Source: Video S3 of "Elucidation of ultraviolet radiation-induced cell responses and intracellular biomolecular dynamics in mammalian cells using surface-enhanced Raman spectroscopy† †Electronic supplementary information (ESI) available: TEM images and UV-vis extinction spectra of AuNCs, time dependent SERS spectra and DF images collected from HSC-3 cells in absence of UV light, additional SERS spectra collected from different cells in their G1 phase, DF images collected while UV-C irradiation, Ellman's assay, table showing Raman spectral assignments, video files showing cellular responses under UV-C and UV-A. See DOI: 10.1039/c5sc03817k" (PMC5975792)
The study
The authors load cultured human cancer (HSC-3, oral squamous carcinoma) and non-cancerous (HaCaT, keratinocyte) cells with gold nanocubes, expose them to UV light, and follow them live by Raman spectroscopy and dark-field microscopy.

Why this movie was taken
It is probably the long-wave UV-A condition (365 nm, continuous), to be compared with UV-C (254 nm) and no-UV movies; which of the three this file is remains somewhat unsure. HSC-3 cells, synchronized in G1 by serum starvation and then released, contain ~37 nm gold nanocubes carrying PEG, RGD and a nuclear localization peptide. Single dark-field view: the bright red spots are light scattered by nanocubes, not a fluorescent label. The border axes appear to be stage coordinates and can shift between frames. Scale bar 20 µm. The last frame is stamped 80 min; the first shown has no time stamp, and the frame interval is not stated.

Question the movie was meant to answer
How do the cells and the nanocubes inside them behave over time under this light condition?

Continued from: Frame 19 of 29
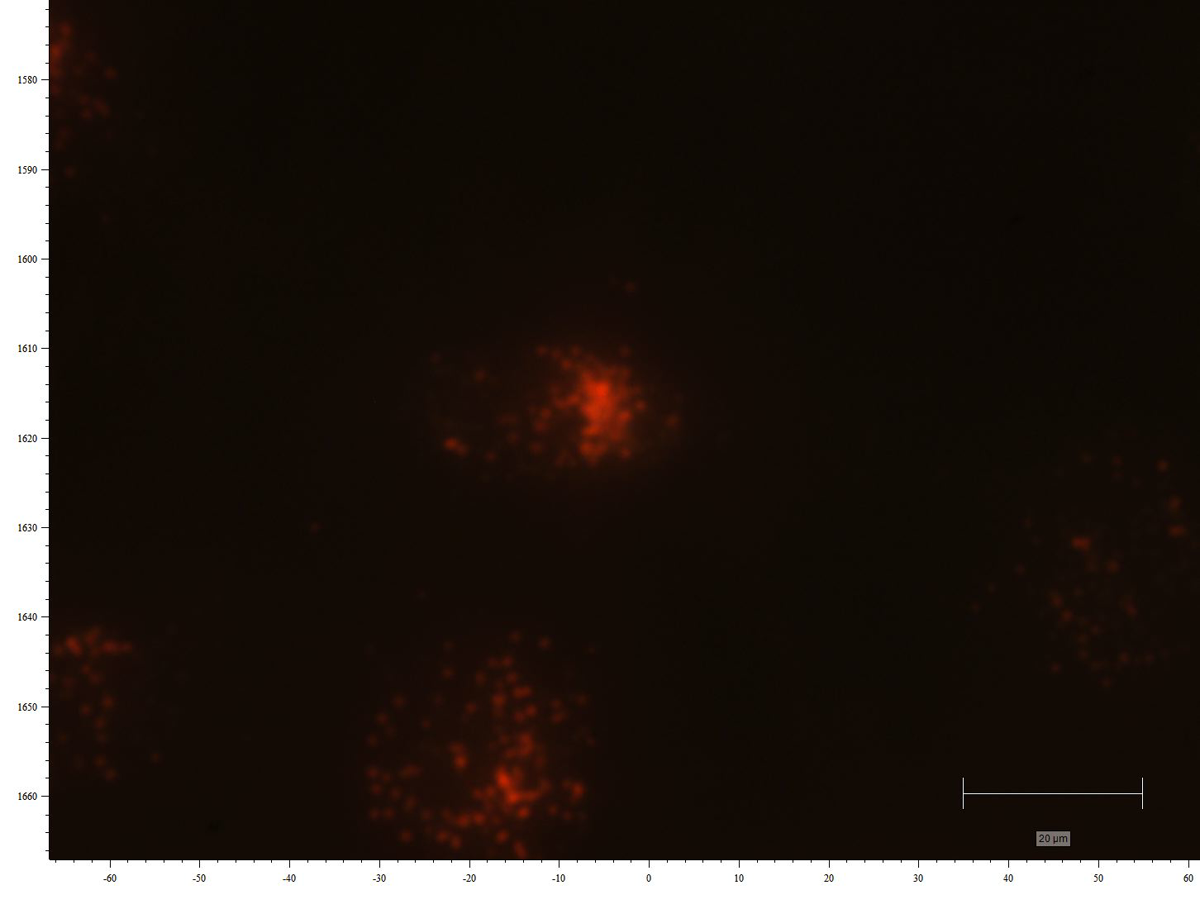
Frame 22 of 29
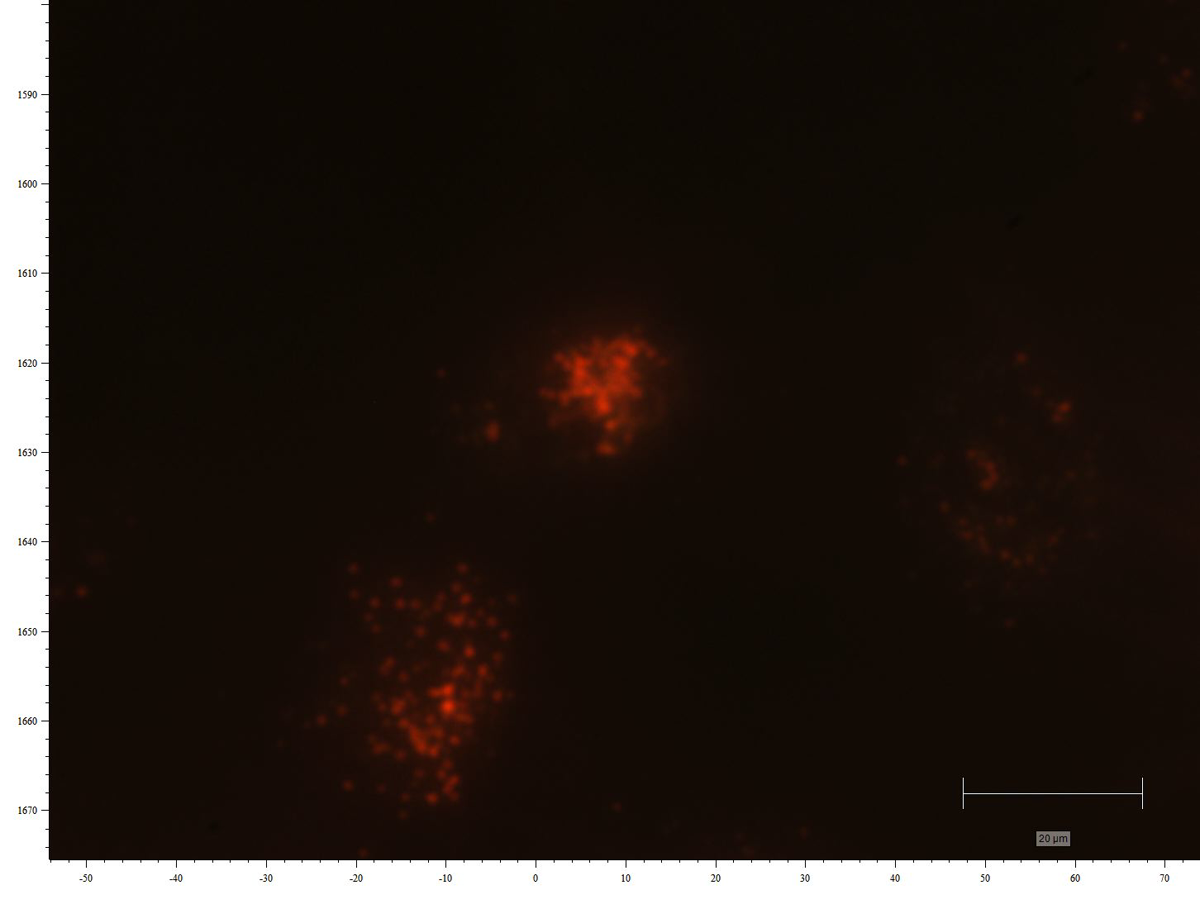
The central cell draws its gold-filled vesicles together again, nearly all of it in the last step. Its band becomes a rounder, branching pool, and the vesicles trailing toward the far store mostly disappear while the store itself persists. Dynein-driven traffic may have added them to the pool, but some could have dropped out of focus, since the view is also repositioned here.

The lower-left cell pulls its vesicles into a narrower territory, from about 23 to 18 µm wide, with a dense axis. Its streaked spots one step earlier probably reflect movement during exposure rather than elongating vesicles. In the right-hand cell, spots now border part of a sparse interior, again suggesting an excluding nucleus.

The central cell itself changes place. It comes nearer the right-hand cell, from about 64 to 46 µm, while that cell hardly moves in stage coordinates and the lower-left cell moves only about 6 µm. The pool and its far store travel together, so the whole cell moved and not just the pool within it. A shift of about 17 µm in one step is fast for crawling, so an unrecorded interval or a loosened cell being pushed are likelier than a sudden sprint. No cell visible here shows fragmentation.

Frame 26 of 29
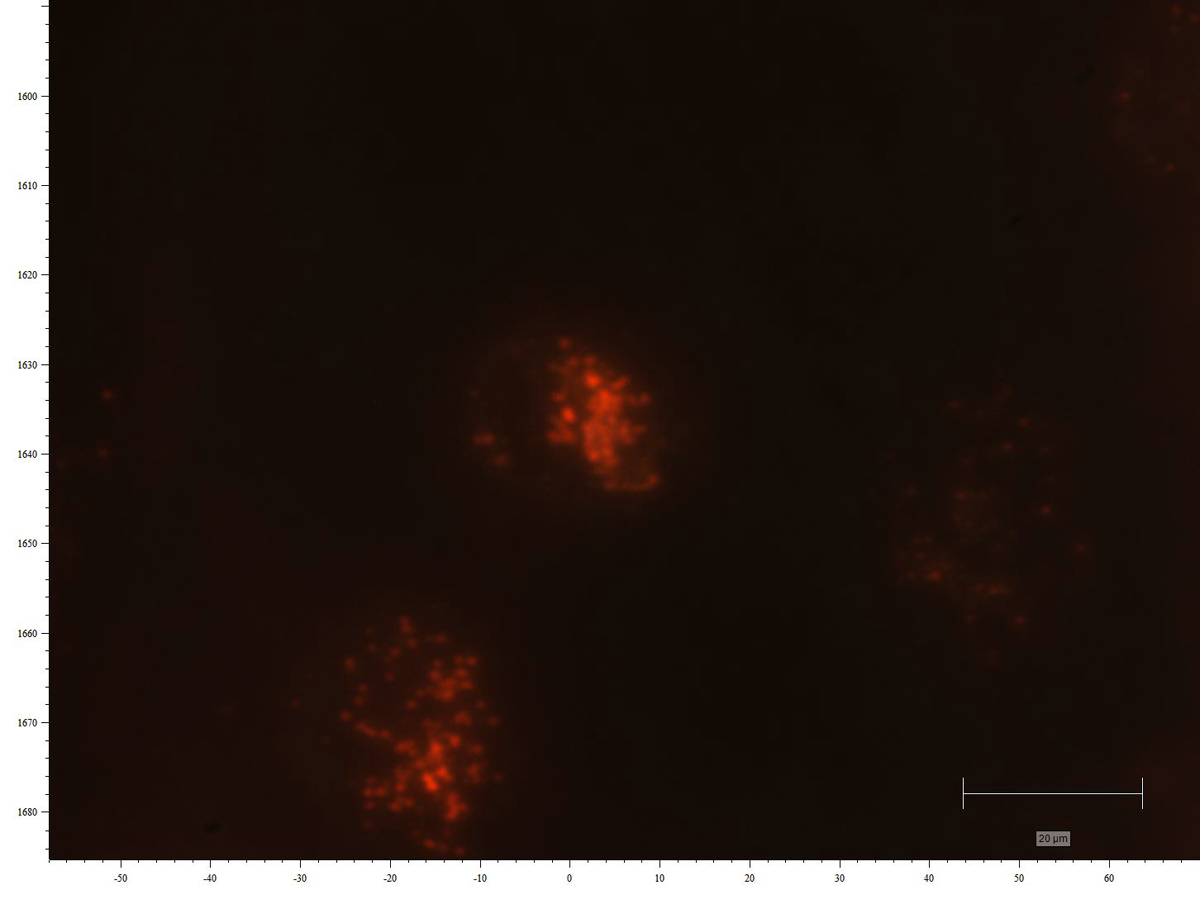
The cells hold their spacing while still remodelling their vesicle stores. The lower-left and right-hand cells end within about 3 µm of where they began relative to the central pool, so the approach of these neighbours has nearly stopped. All three shift together by some 13–16 µm in stage coordinates, which points to the sample slipping rather than to crawling. Partway through, the frame before last returns almost to the first one here: its stage position and the central pool's spot pattern match frame 22 better than any frame between, so the stored order may not be strictly chronological.

The central cell holds a compact pool until the last step, when the pool stretches into an oblique band with a short file of vesicles at one end. The persistent far store becomes two spots. Vesicles may be spreading along microtubules, though tilt or refocusing could expose the pool from another angle. Faint scattering now outlines a rounded body about 20 µm across that encloses both band and far store, so the store probably lies inside the same cell. The sparse zone between them again suits a nucleus excluding vesicles.

The lower-left cell loosens and regathers its stores, ending with a sparser patch on its upper, outer side. The right-hand cell's stores look more scattered and fainter, possibly from defocus. No visible cell blebs or fragments, so a shared light response remains unsupported.

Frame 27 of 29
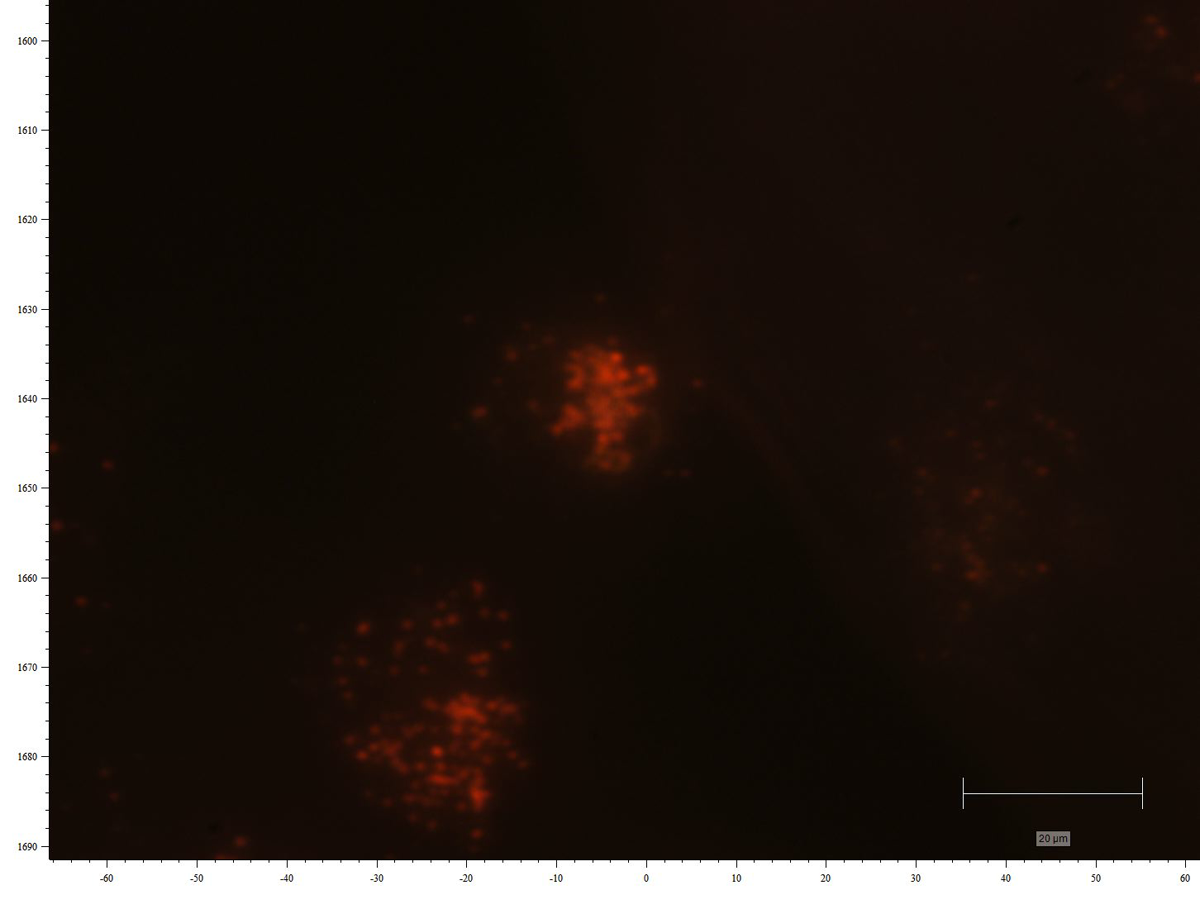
The cells are still redistributing their gold-filled vesicles, but they hold position relative to one another. The central, lower-left and right-hand cells all shift by nearly the same 8 µm in stage coordinates, so the sample probably slipped on the stage and no crawling is needed to explain this step.

The lower-left cell changes most. Its vesicles concentrate in the lower half behind a fairly abrupt transverse front, while separate spots dot the upper half and line its outer margin. This fits a nucleus in the upper half crowding vesicles to one side, with a few lying around or over it, though tilt or focus could expose the same pattern.

The central cell's oblique band contracts into a compact, branched pool, and its end file no longer stands out. The far store again looks like one spot, so its apparent splitting was not lasting. Faint spots now appear beyond the pool's other side, perhaps peripheral vesicles coming into focus. A broad, diffuse sheet with a folded edge now reaches between the central and right-hand cells; it holds no sharp gold spots of its own outside the cells and is probably an out-of-focus film, not gold spilled by a dying cell. No visible cell blebs or fragments.

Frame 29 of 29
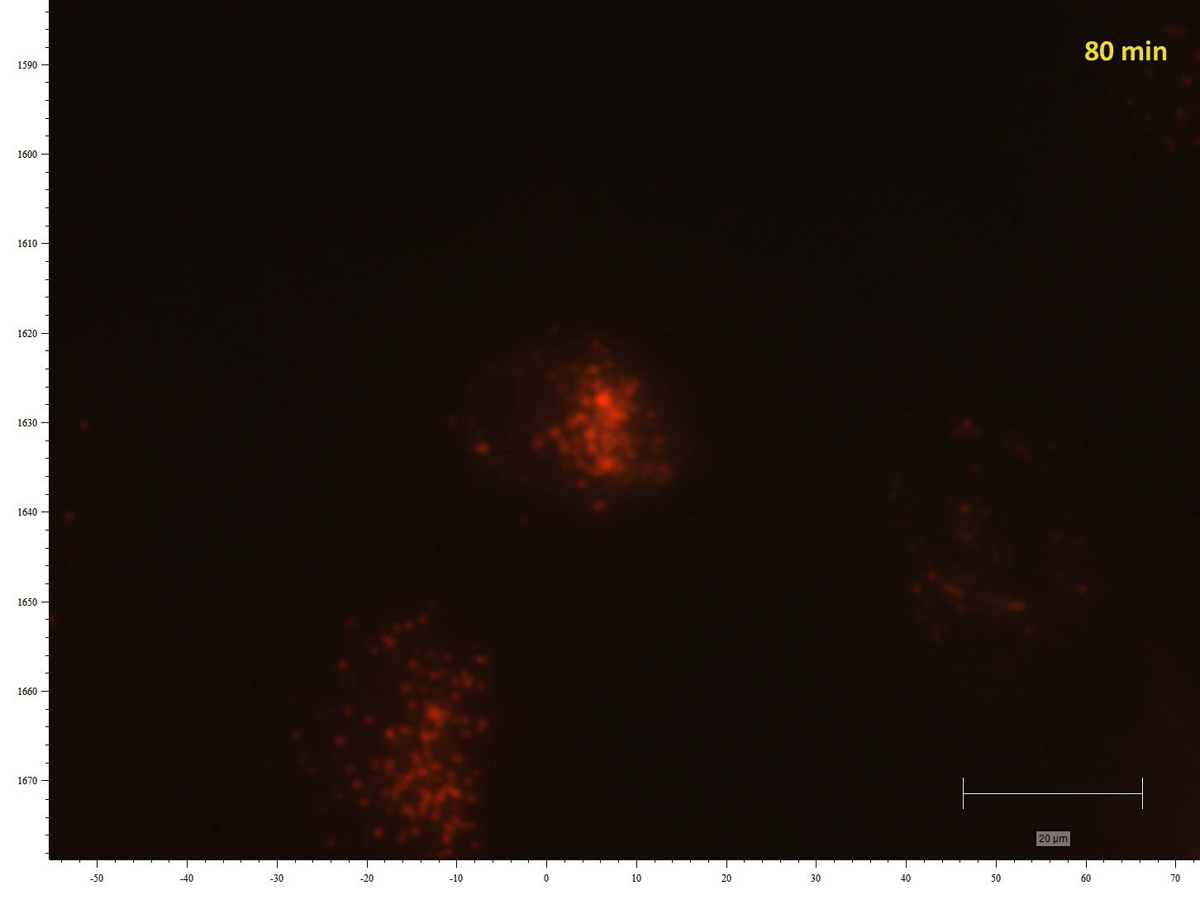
At 80 min the cells still hold their gold in vesicle stores and keep remodelling them, with no visible blebbing, fragmentation or dispersal of gold. The lower-left cell's abrupt front dissolves within one step: its vesicles first line the flank facing the central cell, around a sparser interior, then spread through the territory with a denser lower part. I was therefore too quick to read that front as a nucleus crowding vesicles aside.

The central cell's branched pool loosens into a more granular cluster, while its far store stays about 13 µm away, beyond the sparse zone. This fits local vesicle exchange within a stable layout, though focus may resolve more spots. All three main cells move together by roughly 13–14 µm in stage coordinates, nearly all in the last step, so the sample probably moved.

Transport has not seized up: spots are still being reshuffled between the last frames. In a companion movie of the same study, whose treatment the frames do not name, every cell's spots lock into fixed patterns after about 40 min. If the present movie is UV-A, the cells show no gross acute injury. That fits oral keratinocytes given 365 nm light for 1 h, which became more permeable with negligible lysis [PMC3546716], so membrane or chemical damage, and delayed death, remain possible.

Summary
HSC-3 cells hold gold nanocubes in clusters, probably within endosomes and lysosomes. Motor transport along microtubules could gather these vesicles near the centrosome while others remain peripheral. From the first, unstamped frame, the central cell has a dense, one-sided pool that changes outline but survives to 80 min. A file of vesicles forms around 10 min and has broken up by frame 10. In the 50 min frame the pool is a compact core, and it ends as a granular cluster facing an outlying store across a sparse zone, possibly the nucleus. The lower-left cell varies more, passing through banded, ringed, broad and narrow patterns.

The cells also come closer together. The lower-left cell goes from about 55 to 38 µm from the central cell by frame 22, and from about 104 (frames 4–9) to 67 µm from the right-hand cell. The central cell then closes on the right-hand cell from about 64 to 46 µm in a single step, frame 21 to 22. Rigid sample rotation preserves distances, so it cannot explain these changes. After frame 22 spacing is nearly steady, while all three cells drift together in stage coordinates.

The stored order needs care. Frames 15, 18 and 25 interrupt otherwise smooth changes in spacing, and frame 25 matches frame 22 better than its own neighbours. Some frames may be out of sequence or unevenly spaced, so sudden jumps and reversals should not be read as cell behaviour. Focus changes affect vesicle patterns throughout.

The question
The movie answers partly. The cells continuously rearrange the nanocube clusters, change outline and draw together, yet retain their gold through 80 min. Frames 1, 10, 18, 22 and 29 show this: the central pool persists, and no cell visibly blebs, fragments, divides or disperses its gold. The study's two companion movies, whose frames name no treatment, behave differently. In one, vesicles keep rearranging up to 280 min, as they do here; in the other, every cell's spots lock into fixed patterns after about 40 min and stay so to 165 min. If this movie is UV-A, it neither stops vesicle transport nor causes evident gross injury in this period. Limits remain: the treatments are unconfirmed, only a few cells stay in view, the frame order is doubtful, and dark-field cannot report DNA damage, oxidative stress, membrane leakiness or delayed apoptosis. Sparse zones (frames 10–12, 22, 29) argue weakly against massive nuclear loading, without a nuclear marker.

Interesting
First, vesicle motion itself is a readout of cell health. Its persistence here, against its arrest in one companion movie, could separate a tolerated light dose from one that stops motors, depletes ATP or fixes the cytoplasm. The difference is clear; the cause is a guess. Repeating each condition with ATP and membrane-integrity dyes would test it.

Second, the lower-left and right-hand cells close by nearly 40 µm over the movie, an average of about 0.5 µm/min shared between cells, slow enough for crawling. Loosely attached cells being displaced could do the same, and the largest steps, 15–17 µm, are too sudden for steady crawling unless time is missing. Phase contrast with fixed substrate beads and stamped frames would decide.

Third, the sparse zone between the central cell's pool and far store recurs despite the nuclear localization peptide, and the lower-left cell keeps a vesicle-poor interior for three frames around 30 min. Most visible gold may remain in vesicles outside the nucleus, so Raman spectra could partly report endosomal chemistry. My confidence is moderate; a live nuclear dye with confocal scattering, or electron microscopy, would locate the gold.

